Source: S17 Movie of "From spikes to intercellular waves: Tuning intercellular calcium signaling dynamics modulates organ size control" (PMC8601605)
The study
The authors combine a computational model with live imaging of Drosophila larval wing imaginal discs, the tissue that becomes the adult wing, to ask how calcium activity in single cells and across the tissue is controlled by upstream signals and by gap junctions, and how it relates to organ size.

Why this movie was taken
It is one of a set of genetic perturbations, filmed alongside a control and other genotypes. Here nub-Gal4 drives, in the wing disc pouch, the calcium sensor GCaMP6f (shown in grey, brighter when calcium rises) together with a dominant negative insulin receptor (InsR-DN), which lowers insulin signalling. The disc was dissected from a third-instar larva and cultured ex vivo in Grace's low-ecdysone medium. Single panel, spinning-disc confocal, 20x; the methods give three z-planes 10 µm apart, one time point every 10 s for 1 h (361 frames). The printed clock reads 00:00 on both the first and last frames, probably because it wraps at 60 min. Scale bar 100 µm.

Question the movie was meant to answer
What calcium activity, if any, does the pouch show when insulin receptor signalling is reduced, and where and how often?

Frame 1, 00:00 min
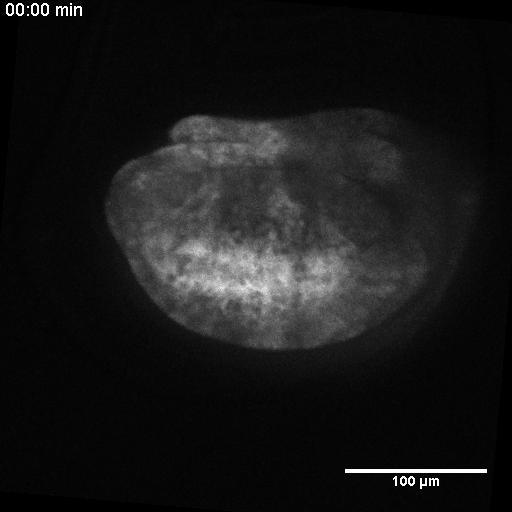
The wing pouch is a folded sheet of tightly packed columnar epithelial cells that will form the adult wing blade, and nub-Gal4 makes these cells express both GCaMP6f and InsR-DN. From other work on this tissue, calcium rises when phospholipase C makes IP3, which opens IP3 receptors on the ER; SERCA pumps then refill the store. Innexin gap junctions let small messengers pass between neighbours, so activity can range from single-cell spikes to short transients, intercellular waves or pouch-wide fluttering. Insulin receptor signalling promotes growth and may also feed into phospholipase C, so InsR-DN tests how much calcium activity remains when that input is lowered.

At the start, the pouch is intact, about 225 µm across, with reporter-expressing folds along one edge. GCaMP6f is brightest in a broad, mottled band across the pouch and dimmer in a central patch beside it. No isolated cell or sharp-edged cluster stands far above its neighbours, so there is no clear spike or wave front at this instant. The band could be raised resting calcium, but stronger nub-driven sensor expression or tissue curving through the focal planes would look the same. Only brightness changing over seconds to minutes will separate calcium signalling from this fixed pattern.

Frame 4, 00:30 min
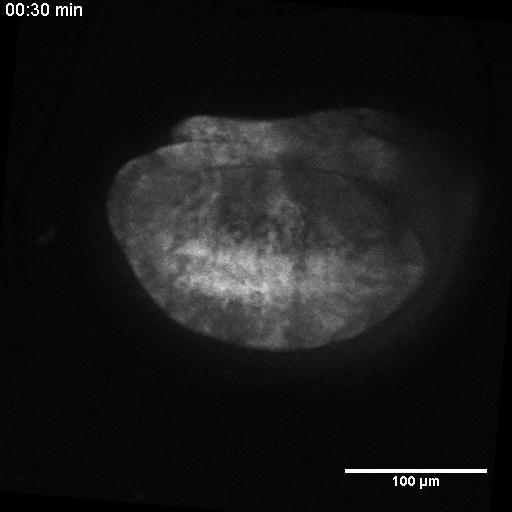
The pouch cells show no clear calcium spike or wave in these 30 seconds. The same patchwork of brighter and dimmer cells persists in the band and around the dim central patch, and no cell or cluster flares and recovers. In other work on this tissue, single-cell spikes last tens of seconds, so this interval could have caught one, but it is too short to say that reduced insulin signalling has silenced the pouch. The persistence suggests that much of the band's pattern reflects sensor level or tissue shape, though steady differences in resting calcium remain possible.

GCaMP6f does fade gradually along the band, most clearly in its half nearer the dim side of the disc. The groove between the pouch and its bordering folds sharpens over the same seconds, so the epithelium is probably settling through the focal planes. Some photobleaching or a slight fall in calcium could add to the dimming, but no front travels between cells.

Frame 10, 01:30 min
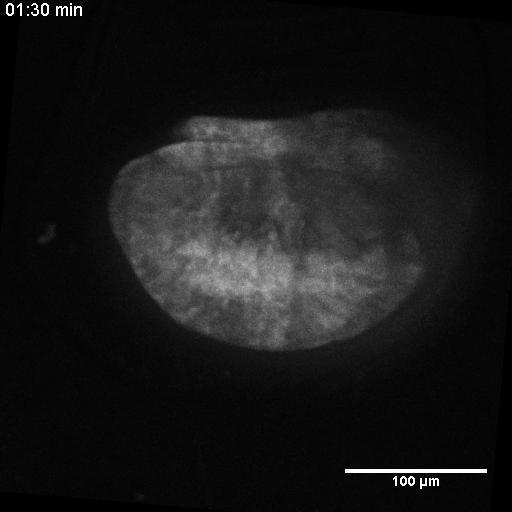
The pouch cells remain without a clear calcium spike or travelling wave for another minute. No cell or cluster flares and recovers, and the bright band, the dim central patch and the brighter strand of cells beside that patch all keep their places. Sampling every 10 s should catch most spikes lasting tens of seconds, so the pouch has probably been quiet, or nearly so, for 90 s. Weak single-cell events could still be hidden in this mottled tissue.

GCaMP6f keeps fading slowly in the brightest part of the band, with no starting point or moving edge. The band's fine mottling blurs as it fades, while radial streaks between the band and the outer pouch margin become clearer. That pairing favours the epithelium shifting through the focal planes over a coordinated fall in calcium, though bleaching or a small drop in resting calcium may contribute. Whether this quiet reflects lowered insulin receptor input or just a gap between events cannot yet be told.

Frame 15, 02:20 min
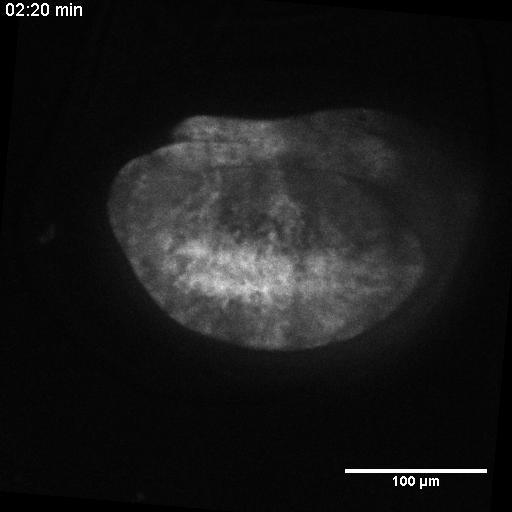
The pouch cells still show no distinct calcium spike or travelling wave, but GCaMP6f brightens again in the half of the band farther from the dim side of the disc, mostly in the last 20 to 30 seconds. The rise spans many cells at once, with no starting cell and no advancing edge, so it does not look like IP3 or calcium spreading through gap junctions.

The epithelium has more likely moved back through the focal planes. The band's fine mottling sharpens as it brightens, the radial streaks toward the outer pouch margin fade, and a fragment lying outside the disc dims over the same seconds, which pouch calcium cannot explain. A modest, shared rise in resting calcium could still be hidden in the brightening.

This recovery means bleaching was not the main cause of the earlier fade. With InsR-DN, the pouch has now gone 140 s without a clear event, still a small part of the hour.

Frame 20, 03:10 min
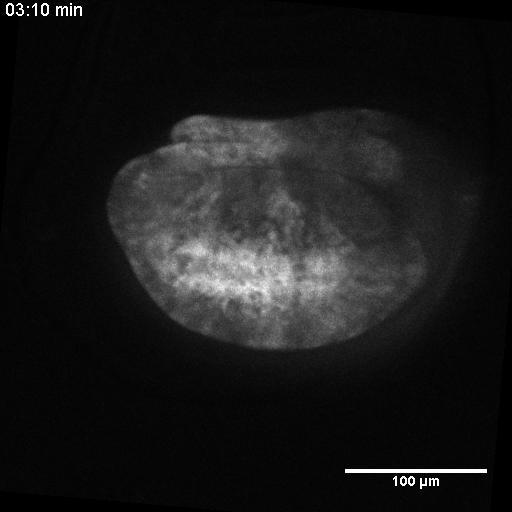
The pouch cells still fire no distinct spike or travelling wave, but GCaMP6f keeps rising along the band, and the rise now includes a block of cells across the narrow dim stripe, in the half nearer the dim side of the disc. This block brightens over about 20 to 30 seconds and then stays bright, while cells farther toward that margin do not follow. Nothing spreads outward from it, as a gap-junction-coupled wave should.

The epithelium is probably still moving through the focal planes. The block gains a sharper oblique border, dark cell-scale gaps become crisper across the band, and the fragment outside the disc disappears. A sustained, modest calcium rise shared by these cells remains possible, and a later fall without refocusing would support it.

With InsR-DN, 190 s have passed without a clear transient. That fits low activity, but is too short to give an event rate.

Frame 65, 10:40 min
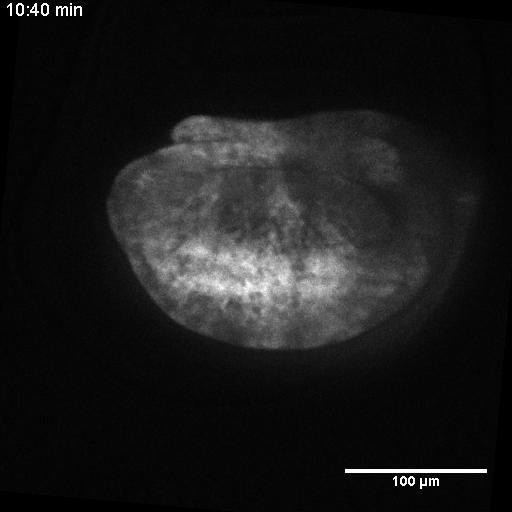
The pouch cells stay mostly at rest for another seven and a half minutes, but one fires the first clear calcium spike of the movie. At 10:00 GCaMP6f flares in a spot about 5 µm across, probably a single cell, at the end of the band next to the narrow dim stripe. It is at baseline 10 s before and 10 s after, so release and clearance took less than 20 s, which fits a small IP3-triggered release from the ER followed by SERCA reuptake. A fainter spot at 03:40 in the block beyond the stripe is less certain. No neighbour lights up around either, so nothing suggests that gap junctions passed on a triggering signal.

The mottled band, the dim central patch and the strand beside it otherwise keep nearly the same cell-scale pattern. The block also stays bright, without spreading or recovering, which favours a change in focus over a brief calcium release, though a lasting rise in resting calcium is not excluded. Small dark gaps along the band's outer edge become slightly crisper, so the epithelium is probably still settling a little. The band does not fade overall, so bleaching is minor.

With InsR-DN, calcium release in the pouch is therefore rare and local, but not abolished.

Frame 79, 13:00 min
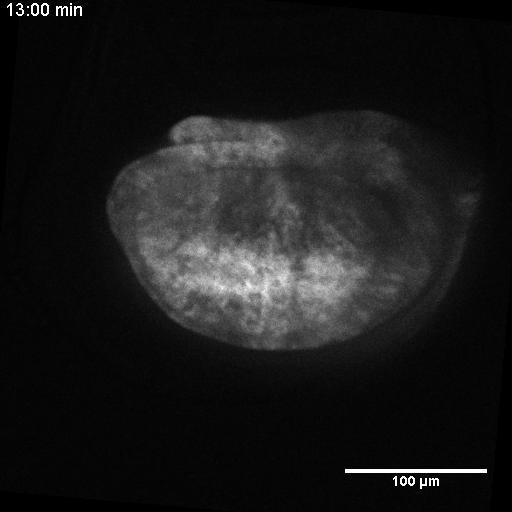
Another pouch cell fires a brief calcium spike in these 140 seconds. At 11:10 GCaMP6f flares in a small spot beside the block, on its side toward the folds, for a single 10 s sample; a fainter spot at 12:40, in the half of the band farther from the dim side, is less certain. Neither recruits a neighbour, so each is probably an independent ER release, and no spreading transient or slow intercellular wave appears.

Around these events, the epithelium is continuing its slow shift through the focal planes. Cells between the band and the outer pouch margin gain contrast step by step, with bright outlines around dark cores, and similar dark cores appear in the bordering fold. Meanwhile, the brightest part of the band and a small bright patch near the opposite end of the pouch soften, and the fold at the dim side blurs. Gains and losses in different places fit a curved sheet tilting or settling better than a shared calcium rise. The dark cores are probably nuclei, rounded cells or low-expressing cells, not sites of calcium signalling.

The block across the dim stripe stays bright, so it still does not behave like a transient. With InsR-DN, the pouch has given two clear single-cell spikes in 13 minutes.

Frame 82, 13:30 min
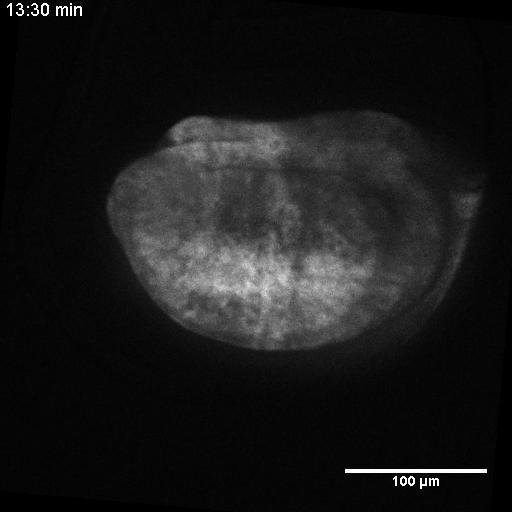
The pouch cells fire no distinct spike and pass no wave between neighbours in these 30 seconds, followed every 10 s. GCaMP6f falls modestly across the band, including the block beyond the narrow dim stripe, with no starting cell and no moving edge.

The epithelium has more likely shifted back through the focal planes, reversing the drift of the previous interval. As the band dims, the dark cores near the outer pouch margin lose their crisp outlines step by step. Meanwhile, the groove beside the bordering folds sharpens, and the fold and small patch at the dim side of the disc become brighter and clearer. An earlier note said that a fall in the block without refocusing would support a calcium rise there; this fall comes with refocusing, so it does not. A small shared drop in resting calcium could still be hidden in it.

With InsR-DN, the pouch is at rest here, as it is between its rare single-cell spikes.

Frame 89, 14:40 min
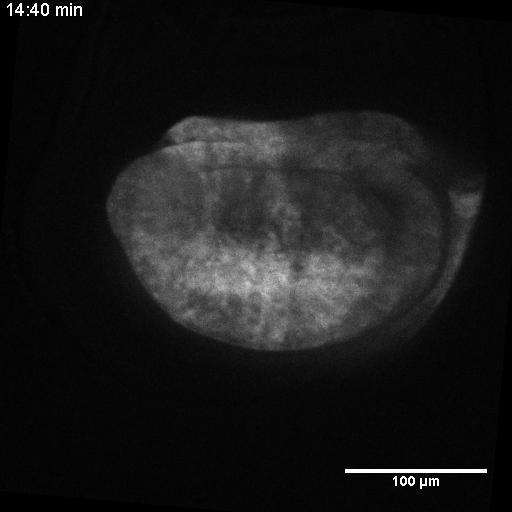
One cell at the far edge of the block beyond the narrow dim stripe fires a brief calcium spike in these 70 seconds. GCaMP6f flares there at 13:50 in a spot only a few micrometres across, and is at baseline 10 s before and about there again 10 s after. Such a fast return fits a small ER release cleared by SERCA. The cells around it stay dark, so the release did not pass onward through gap junctions in any visible amount, and no wave crosses the pouch.

Elsewhere GCaMP6f drifts a little lower across the band, gradually and without a starting cell, while the fold at the dim side of the disc brightens and appears wider. The band's mottling softens as radial streaks toward the outer pouch margin, and pale strands bordering the central patch, become clearer. This continues the previous shift and repeats the pairing seen at 1:30, so the curved epithelium is probably still moving through the focal planes. A small fall in resting calcium remains possible, but would not explain the sharper streaks.

With InsR-DN, local release therefore continues at a low rate; the control is still needed to link that rate to insulin signalling.

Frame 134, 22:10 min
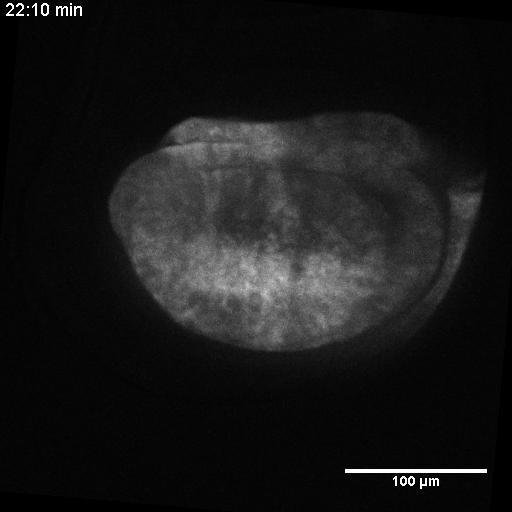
Cells in a bordering fold fire the brightest calcium flares so far, and single pouch cells keep spiking, so low insulin receptor signalling has not abolished release in either place. In the fold, one spot about 7 µm across flares at 16:10 for a single 10 s sample. About 20 µm away, an oval of roughly 7 by 13 µm, one large cell or a small cluster, jumps to its peak at 16:50, holds to 17:10 and is almost back to baseline at 17:20. The two are only 40 s apart, but the tissue between them stays dark throughout, so no visible wave links them; a shared local trigger is possible.

In the pouch, a spot 3 to 4 µm across flares at 15:10 and fades by 15:30, in the half of the band farther from the dim side, and another flares at 20:10 on the band's outer edge. A fainter spike at 17:30 falls within 2 µm of the site that fired at 13:50, probably the same cell firing again. These releases last about 10 to 20 s and recruit no visible neighbours, which fits IP3-triggered release in single cells and SERCA reuptake, with too little IP3 next door to carry it on.

Pale streaks bordering the central patch sharpen slowly, consistent with continued settling.

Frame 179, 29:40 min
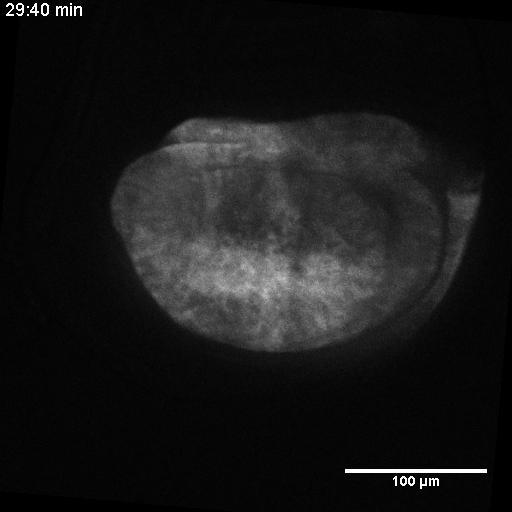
Pouch cells continue to fire single, brief calcium spikes in these seven and a half minutes, but rarely. The clearest is at 26:10, in the half of the band farther from the dim side, where a spot the size of one cell is lit for a single 10 s sample. A weaker spot at the edge of the dim central patch lasts from 23:10 to 23:20, and still fainter flickers at 27:50 and 28:50 are uncertain. All recover within one or two samples and none has lit neighbours, as expected if each cell releases its own ER calcium and SERCA clears it before enough IP3 or calcium crosses the gap junctions to fire the next cell. The fold that flared at 16:10 and 16:50 stays quiet, so nothing suggests that it is a frequent pacemaker.

GCaMP6f otherwise keeps its long-standing pattern: the mottled band, the dim central patch and the strand beside it all hold their places. This stability fits mainly fixed differences in sensor level or tissue depth, and gives no sign of runaway calcium or tissue breakdown in culture.

With InsR-DN, the first half hour has given six clear pouch spikes and two fold flares, plus fainter candidates, and no wave.

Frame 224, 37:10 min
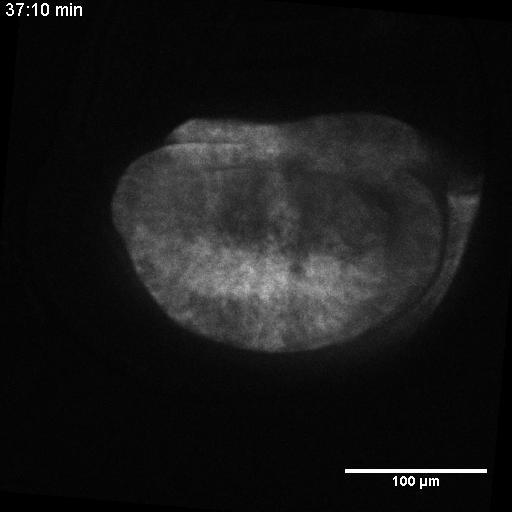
Two pouch cells about 70 µm apart fire calcium spikes almost together, one mid-band at 30:50 to 31:00 and one near the outer margin at 31:00 to 31:10. Each spot is 4 to 5 µm across, the size of a single cell, and is back at baseline within about 20 s. The tissue between them stays dark, and a wave moving at the 0.76 µm/s measured for wing discs in vivo (PMC4980486) would need about 90 s to cover the distance, so these are probably independent firings that coincide by chance.

Two more cells fire alone: one in the block beyond the narrow dim stripe at 33:20, about 5 µm from the site of the 13:50 spike, and one at 36:20 in the half of the band farther from the dim side. Both are lit for a single 10 s sample. This speed fits a small IP3-triggered ER release and SERCA reuptake. Gap junctions may drain IP3 into resting neighbours with too little of their own to fire, though coupling was not measured.

With InsR-DN, the pouch therefore keeps its pattern of sparse, single-cell spikes, with ten clear ones so far.

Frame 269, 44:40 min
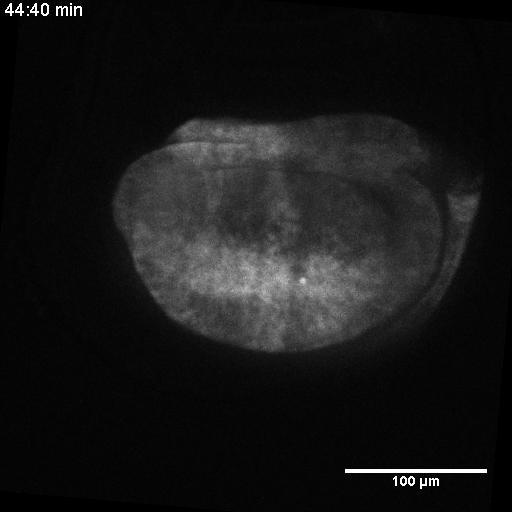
Pouch cells keep firing brief, isolated calcium spikes at scattered sites, so low insulin receptor input still permits local release. One cell beside the narrow dim stripe flares at 39:30, and a weak spot in the block flickers at 39:20 and again at 39:40 to 39:50. Toward the dim side of the disc, a faint streak is lit near the pouch margin at 40:20 to 40:30, and another at the far edge of the block from 43:30 to 43:50. These are elongated where most spikes are round, probably because the sheet curves there and its columnar cells are seen partly from the side. At 44:40 a bright, sharp spot 4 to 5 µm across lights up at the block's edge, absent 10 s earlier.

These spikes last 10 to 30 s, come at different sites and have no lit cells around them, so no wave connects them. Each is probably a separate IP3-triggered release that neighbours do not join.

The block has now fired several times, but so has the rest of the band, so its cells need not be unusually excitable. The pace is much as before: a clear spike every few minutes, which fits cells firing by chance from a low level of IP3.

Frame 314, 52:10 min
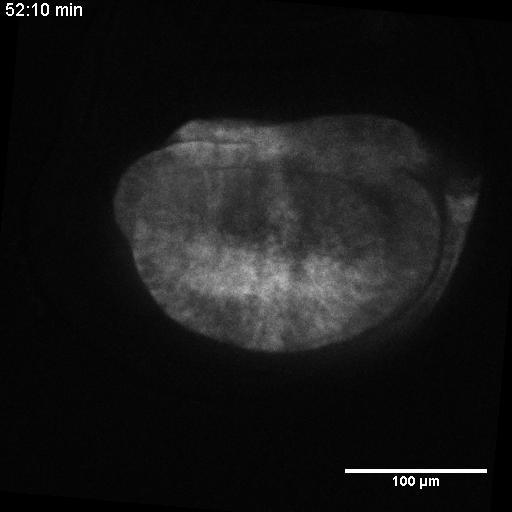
The pouch cell that fired at 44:40 has cleared its calcium by 44:50, so its spike lasted under 20 s. That fits a brief IP3-triggered release followed by SERCA reuptake, and rules out a lasting calcium overload, as in a dying cell.

Three more clear spikes follow. A cell in the half of the band farther from the dim side fires at 46:40 to 46:50 and again at 50:10 to 50:20. Both flares lie within about 2 µm of the spot that fired at 15:10, so this is probably one cell firing at irregular, long intervals. It may make slightly more IP3 than its neighbours, or refill its ER stores faster. A second cell, in the block about 11 µm from the 44:40 site, fires at 46:50, and a fainter one mid-band at 51:10. None has lit neighbours, so even a cell that fires repeatedly does not pull the cells around it into a transient.

The mottled band, dim central patch and strand barely change, again suggesting mostly fixed sensor level or tissue depth.

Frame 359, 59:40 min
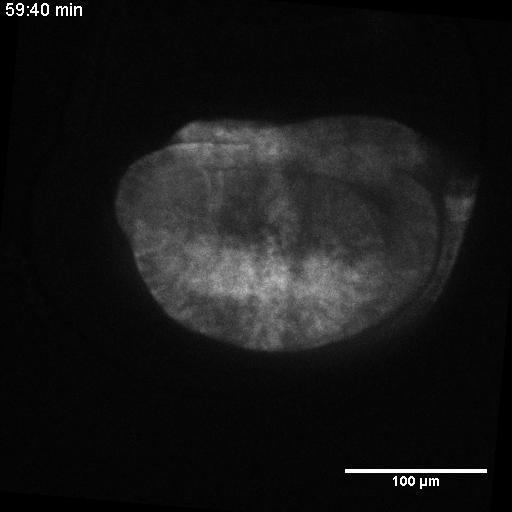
Pouch cells go on firing sparse, single-cell calcium spikes to the end of the hour. The clearest is at 57:40, between the band and the outer pouch margin close to the narrow dim stripe. Fainter spots appear within the band at 54:00, from 54:30 to 54:50 and at 59:10. Each recovers within 10 to 30 s without lighting its neighbours, so cells still fill their ER stores, release from them and clear the calcium after an hour in culture. No spreading transient or wave appears.

The pale streaks bordering the dim central patch and the groove beside the folds sharpen gradually while the band keeps its pattern, so the epithelium is probably still settling through the focal planes.

Across the hour, this InsR-DN pouch fired 18 clear local spikes, about 30 if fainter ones are counted, and a bordering fold flared twice; none was seen to recruit neighbours. Cells can therefore still release calcium, but probably make too little IP3 to carry a wave through gap junctions. Only the control can show whether lowered insulin signalling causes this sparse activity.

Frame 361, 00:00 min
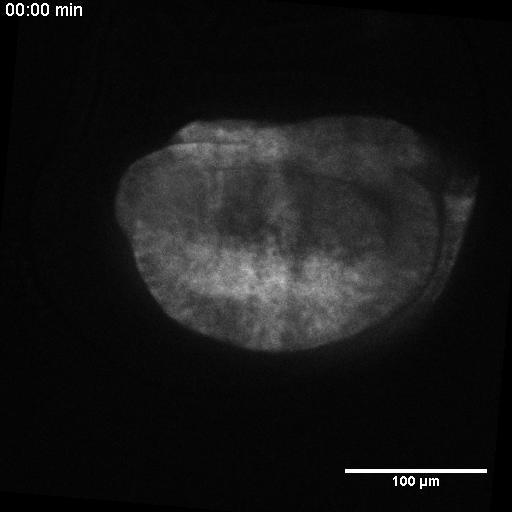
The pouch and fold cells stay at rest through the last 20 seconds, followed every 10 s to 60 min, where the clock has wrapped to 00:00. No cell flares and no wave starts, a gap that is usual here, since clear spikes come minutes apart.

GCaMP6f keeps its pattern in the band, dim central patch and strand, with only a slight softening of the band and of the pale streaks bordering the patch. The streaks had been sharpening, so this small reversal suggests the epithelium shifting in focus rather than a calcium change.

The count therefore stays at 18 clear pouch spikes and two fold flares. With InsR-DN, cells can still release calcium, but none was seen recruiting neighbours. Low IP3 is a likely reason, though weak gap-junction coupling could give the same result: discs with Inx2 knocked down show random sparkles in single cells or small groups instead of waves (PMC4980486). This movie cannot separate them.

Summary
Wing pouch epithelial cells can release calcium from the ER through IP3 receptors, clear it with SERCA pumps, and share small messengers through gap junctions. Here nub-Gal4 lowers their insulin receptor input. GCaMP6f rose and fell in broad areas (fading to 1:30, brightening to 3:10, dimming by 14:40), but with refocusing, so the epithelium was probably moving through the focal planes. Over this, single pouch cells fired brief spikes from 10:00 to the end of the hour: 18 clear ones, about 30 with fainter ones. Each was 3 to 5 µm across where round, and most lasted 10 to 20 s. A bordering fold flared at 16:10 and, about 20 µm away, from 16:50 to 17:10. No lit neighbours were seen around any pouch spike. Cells can therefore still release and clear calcium, but release stayed local, probably because neighbours had too little IP3 to join.

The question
With InsR-DN, the pouch shows sparse single-cell spikes scattered mainly over the band and its edges, a clear one every few minutes, and no intercellular wave or fluttering. This resembles the companion controls rather than falling clearly below them: the same count gives about 34 events in this disc, 11 in the untreated control and 28 in the RyR-RNAi control, though weak spikes are harder to detect in both controls. The InsR-CA disc is very different, with large multicellular flares throughout a bigger pouch. So activity rises when the receptor is overactive, but a fall when it is inhibited cannot be shown from one disc against an already quiet control. From other work, local spikes occur in cultured discs with or without added insulin, and waves need fly extract (PMC5317010), so little activity may depend on insulin in this medium. A route exists, since genetic work links the insulin receptor to PLC-γ in wing growth (PMC3221684).

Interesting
1. A cell in the half of the band farther from the dim side fired at 15:10, 46:40 and 50:10, each time within about 2 µm, and one at the edge of the block at 13:50 and 17:30. Some cells may make more IP3 or refill their stores faster. I am fairly confident of the shared sites, less so that they are single cells. A membrane marker and longer full-rate movies would test it.

2. The companion disc with gap junctions blocked by carbenoxolone gave about 180 events on the same count, far more than here. If that holds across discs, open junctions may drain IP3 and quiet cells, so the sparseness here would point to low IP3 with coupling intact. Confidence is low, from single discs. Adding carbenoxolone to InsR-DN discs would test it.

3. The pouch margin at one end of the band drew inward by roughly 7 µm over the hour, and a notch there deepened. Cells may be contracting or a fold may be forming, although tilting or drift could look similar. I am fairly sure of the outline change but unsure of its cause. Full-depth stacks with membrane and myosin markers, with and without a myosin inhibitor, would separate these.

